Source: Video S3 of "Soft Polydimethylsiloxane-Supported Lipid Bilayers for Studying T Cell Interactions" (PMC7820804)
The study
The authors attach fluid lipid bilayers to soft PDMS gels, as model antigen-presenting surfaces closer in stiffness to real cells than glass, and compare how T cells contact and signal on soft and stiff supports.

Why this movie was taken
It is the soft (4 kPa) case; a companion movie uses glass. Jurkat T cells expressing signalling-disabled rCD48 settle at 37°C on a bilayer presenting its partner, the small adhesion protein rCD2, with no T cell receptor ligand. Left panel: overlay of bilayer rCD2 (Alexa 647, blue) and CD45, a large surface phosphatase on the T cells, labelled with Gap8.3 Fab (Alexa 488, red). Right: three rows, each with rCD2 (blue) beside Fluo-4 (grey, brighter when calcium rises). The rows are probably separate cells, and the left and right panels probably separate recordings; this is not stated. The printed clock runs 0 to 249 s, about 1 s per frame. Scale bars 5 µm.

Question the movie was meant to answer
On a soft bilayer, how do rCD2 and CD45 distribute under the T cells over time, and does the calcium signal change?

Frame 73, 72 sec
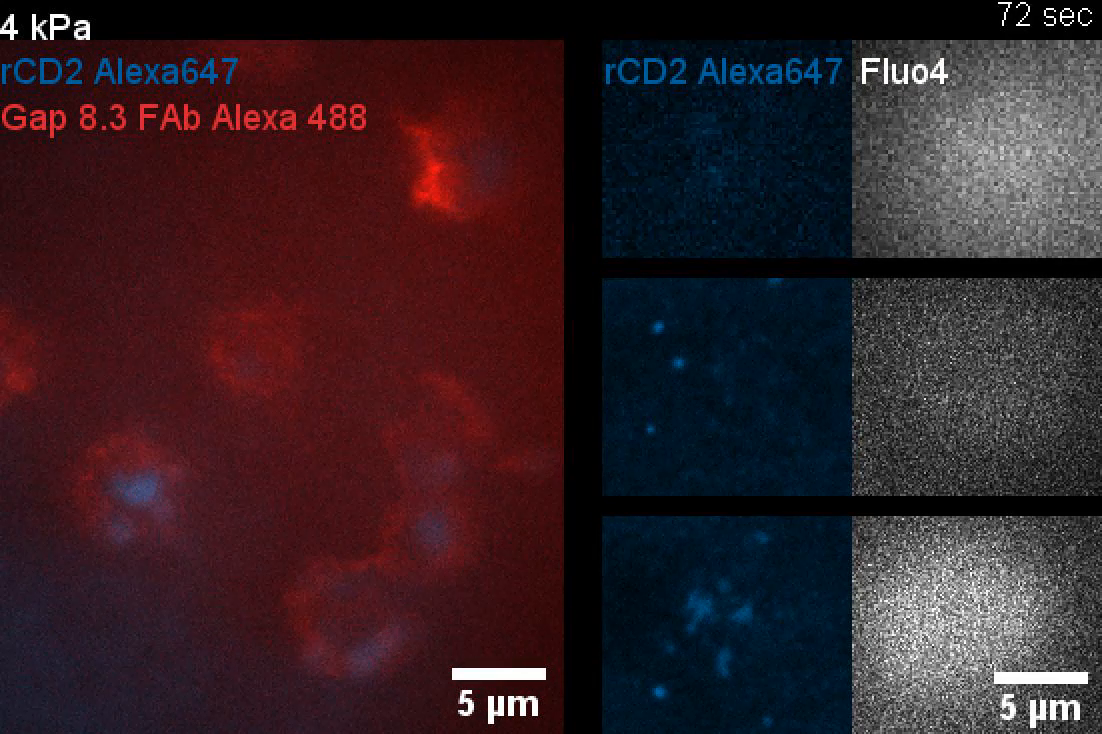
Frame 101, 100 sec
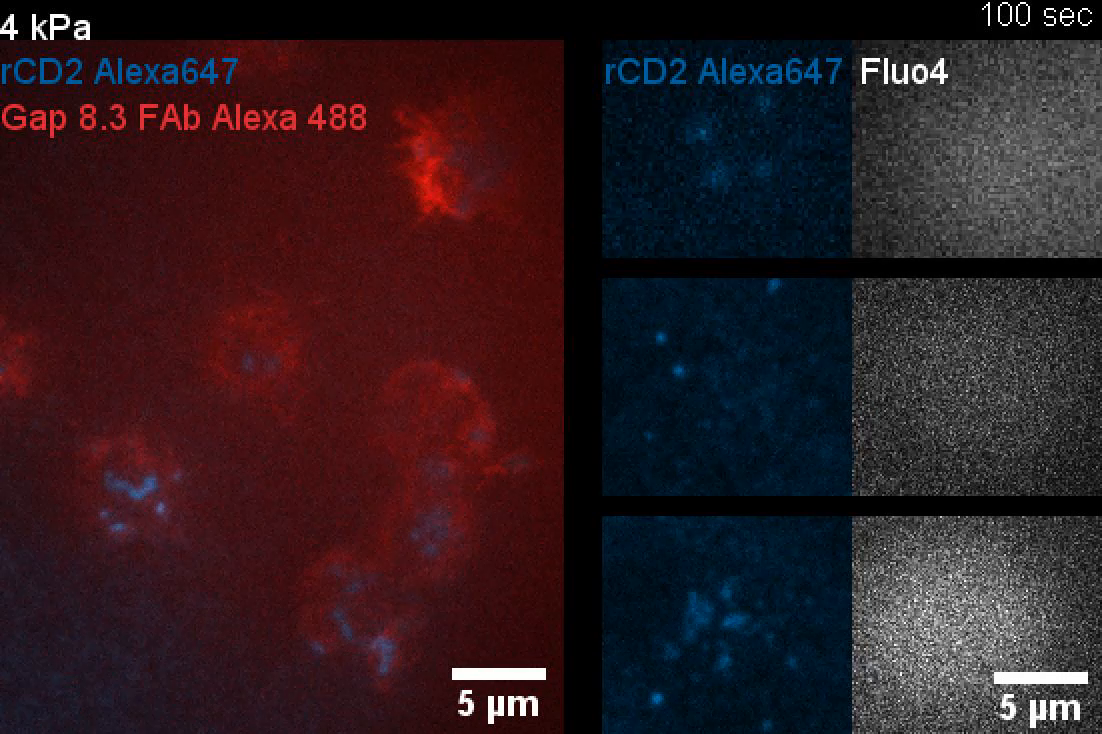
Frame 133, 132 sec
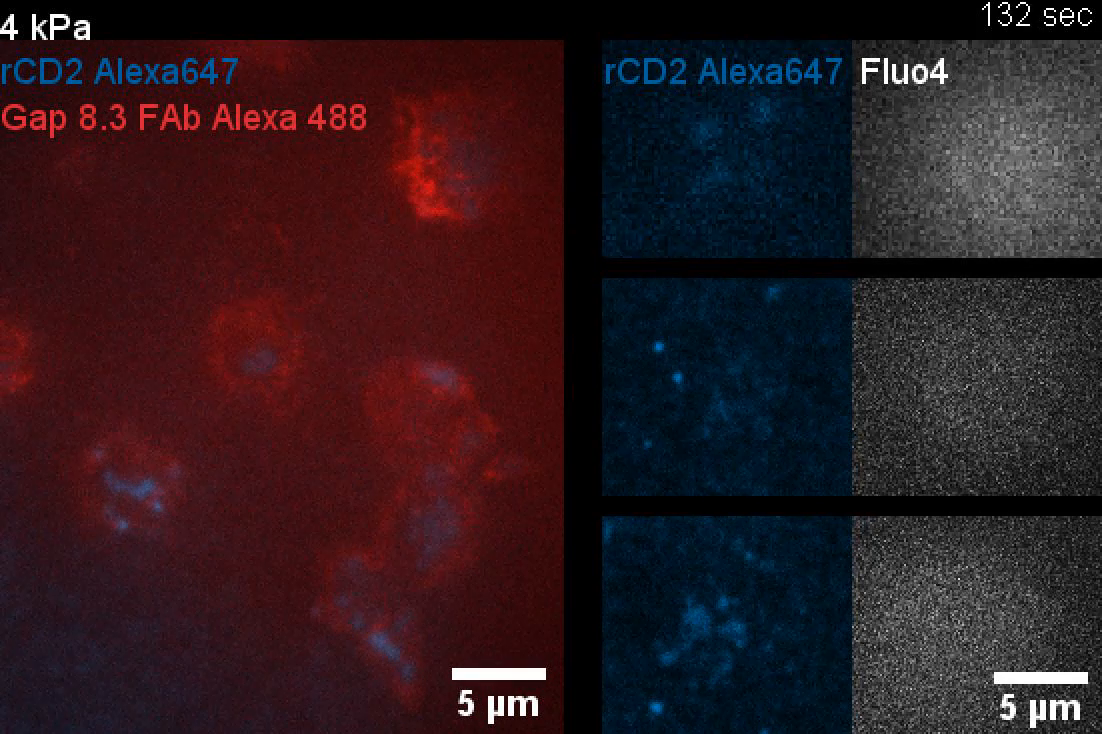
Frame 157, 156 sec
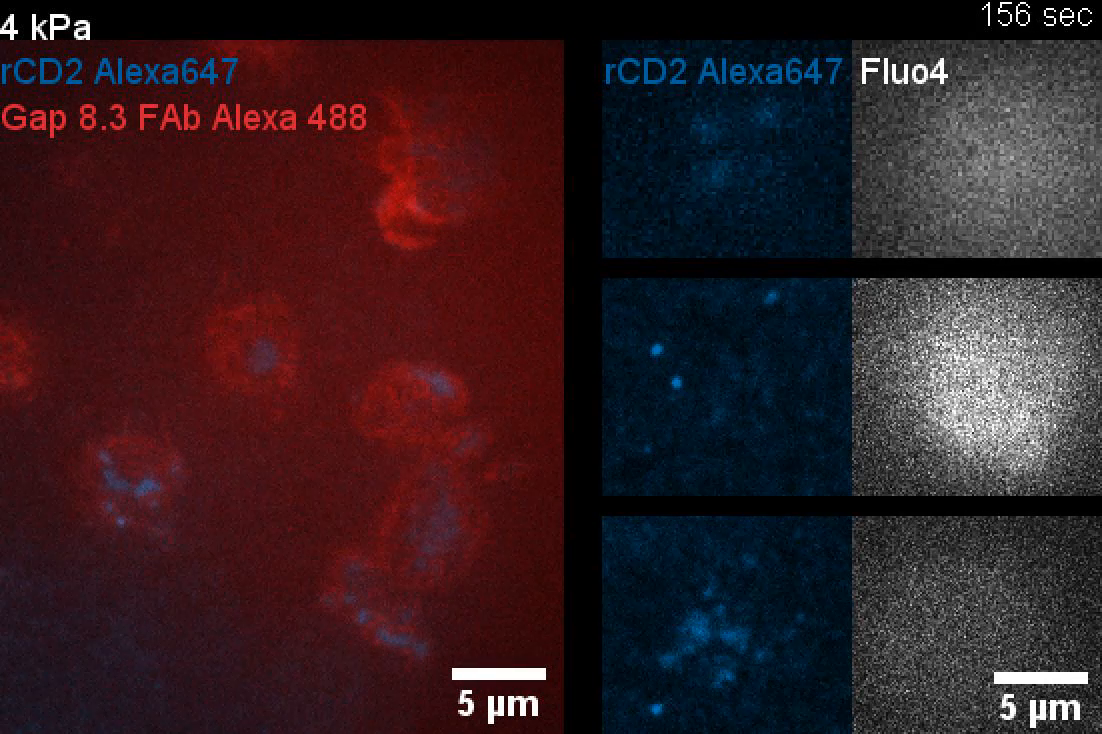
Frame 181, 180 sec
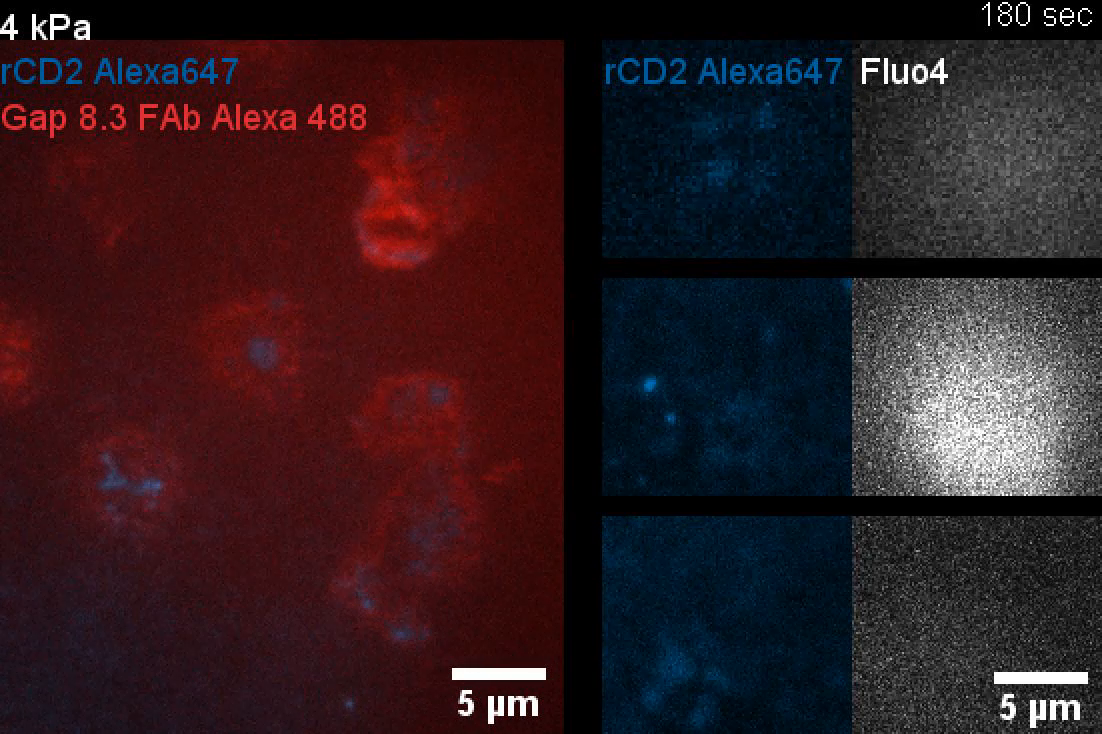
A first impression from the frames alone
Faint, lacy rCD2 gathers under the cell body before the late calcium burst. Seen: the two bright rCD2 spots lie toward the edge of the Fluo-4-bright cell, while a dim, patchy rCD2 texture becomes visible under the cell body from roughly 92 to 135 s, before calcium fires at 152 to 156 s. Inference: the relevant contact may be this broad weak apposition rather than the bright spots, which would weaken the reading that tiny contacts sufficed. It could also be a slow focus change.

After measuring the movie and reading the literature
Faint adhesion patch grows before a calcium burst
Under one of six T cells watched, a faint lacy patch of adhesion protein spread on a soft membrane for about a minute before the cell's calcium rose, but nothing here shows that the patch caused the rise.

T cells can fire calcium on a bilayer that carries only an adhesion protein, and the usual explanation is that close contacts exclude the phosphatase CD45. In the middle calcium row of this soft-gel movie the eye sees bright rCD2 dots and a late calcium burst. The first reader noticed a faint lacy texture under the cell and proposed it as the relevant contact.

What cannot be tested comes first. The calcium rows show no CD45, no cell that fails to signal and no view before landing. Cause is therefore open.

The texture itself is real, in 1 of 6 cells. With a mask taken only from Fluo-4, rCD2 at the centre of the cell goes from 0.92 of the panel median to 1.18 by frames 128-143, while the outer ring falls. The fastest growth anywhere in the panel is at the disc centre. Calcium rises at frames 154-158, about a minute after the patch is clear at frame 93. Focus sharpening explains part of the rise up to frame 80; after that the edge spots are flat or falling and the patch keeps growing. Rising noise at constant background points to bleach correction or rescaling, so areas are soft: 13 or 4 square micrometres for the row, depending on threshold.

Several measurements weaken the causal reading. Contact area just before calcium varies about tenfold across the six cells. In this cell the patch is already large 30-40 seconds earlier, and it dims slightly just before calcium. The other five cells show no such lace; four gather rCD2 in brighter patches before calcium, and one shows mainly two spots.

The dots are suspicious. All four drift together, two sit at or beyond the cell's edge, and two are visible as soon as focus arrives, while the cell is still a shadow. They may be specks fixed to the surface. But the lace follows the same drift, so anchored contacts remain possible.

The paper says very small contacts suffice on soft gels and shows another cell; it does not describe this patch. The nearest work measured contact growth with calcium on rCD2 bilayers and found faster growth, earlier calcium, with a median 6 square micrometres. A rival cause is the nickel lipid: at 2%, the amount used here, it made 24% of such cells signal without any rCD2.

Verdict: observation confirmed in one cell; that it triggered calcium cannot be told from this movie.

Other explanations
Focus settling and loss of haze: real to about frame 80 (edge spot s4 rises 5x from frames 16-31 to 64-79); about 10% as main cause of the later rise.
Bleach correction or gain: inflates contrast, cannot alone reverse 0.82 to 1.33; about 5%.
Fluo-4 bleed-through: <3%, no sustained step.
A bilayer feature rather than a contact: the lace moves with the surface specks and not with the Fluo-4 disc, but it grows, remodels (correlation 0.25 by frames 196-210) and is centred on the disc; about 10%.
Small bright spots are the triggering contacts, as the authors' text on very small contacts would have it: not excluded, about 20%.
Nickel-chelating lipid triggers calcium irrespective of rCD2: bilayers here contain 2%; at 2% without ligand 24% of rCD48 Jurkats signalled, and at 5-10% rCD2 did not change the fraction. Not excluded, about 40%; compatible with the patch marking membrane apposition.

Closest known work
Nearest: PMC6628812 (opened in passages). Same: rCD48 Jurkats, rCD2 bilayer, contact growth and Fluo-4 together; faster growth gives earlier calcium; median contact area 6 um2 at calcium (13 cells). Differs: CD45 exclusion defines the contact, no soft gel mentioned in the passages read. What is left as new: one dim, slow example on a soft gel, plus the suspicion that the bright dots are fixed specks.
PMC7859345 (opened): Ni-NTA lipid alone signals; CD45 exclusion not sufficient. Main rival on cause.
PMC10036606 (opened in passages): contact area at calcium release, <0.2% of cell surface, but with TCR ligand.
PMC8488633 (opened in passages): CD58 contact areas with TCR adducts.
PMC7820804: source, opened.

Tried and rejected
Three scripts stopped on errors and were redone. Spot 2's track collapsed onto spot 1 after about frame 182; spot geometry is used only to frame 179. Whole-panel area at a low percentile was dominated by haze and noise and not used. Hand-drawn zone rechecked with a Fluo-4-only mask. Common contact-area threshold for calcium: not supported. Pre-landing test of the dots: not possible, since the cell is there from frame 1 and early frames are out of focus. Bleach correction cannot be undone without raw data. One literature search gave nothing relevant.

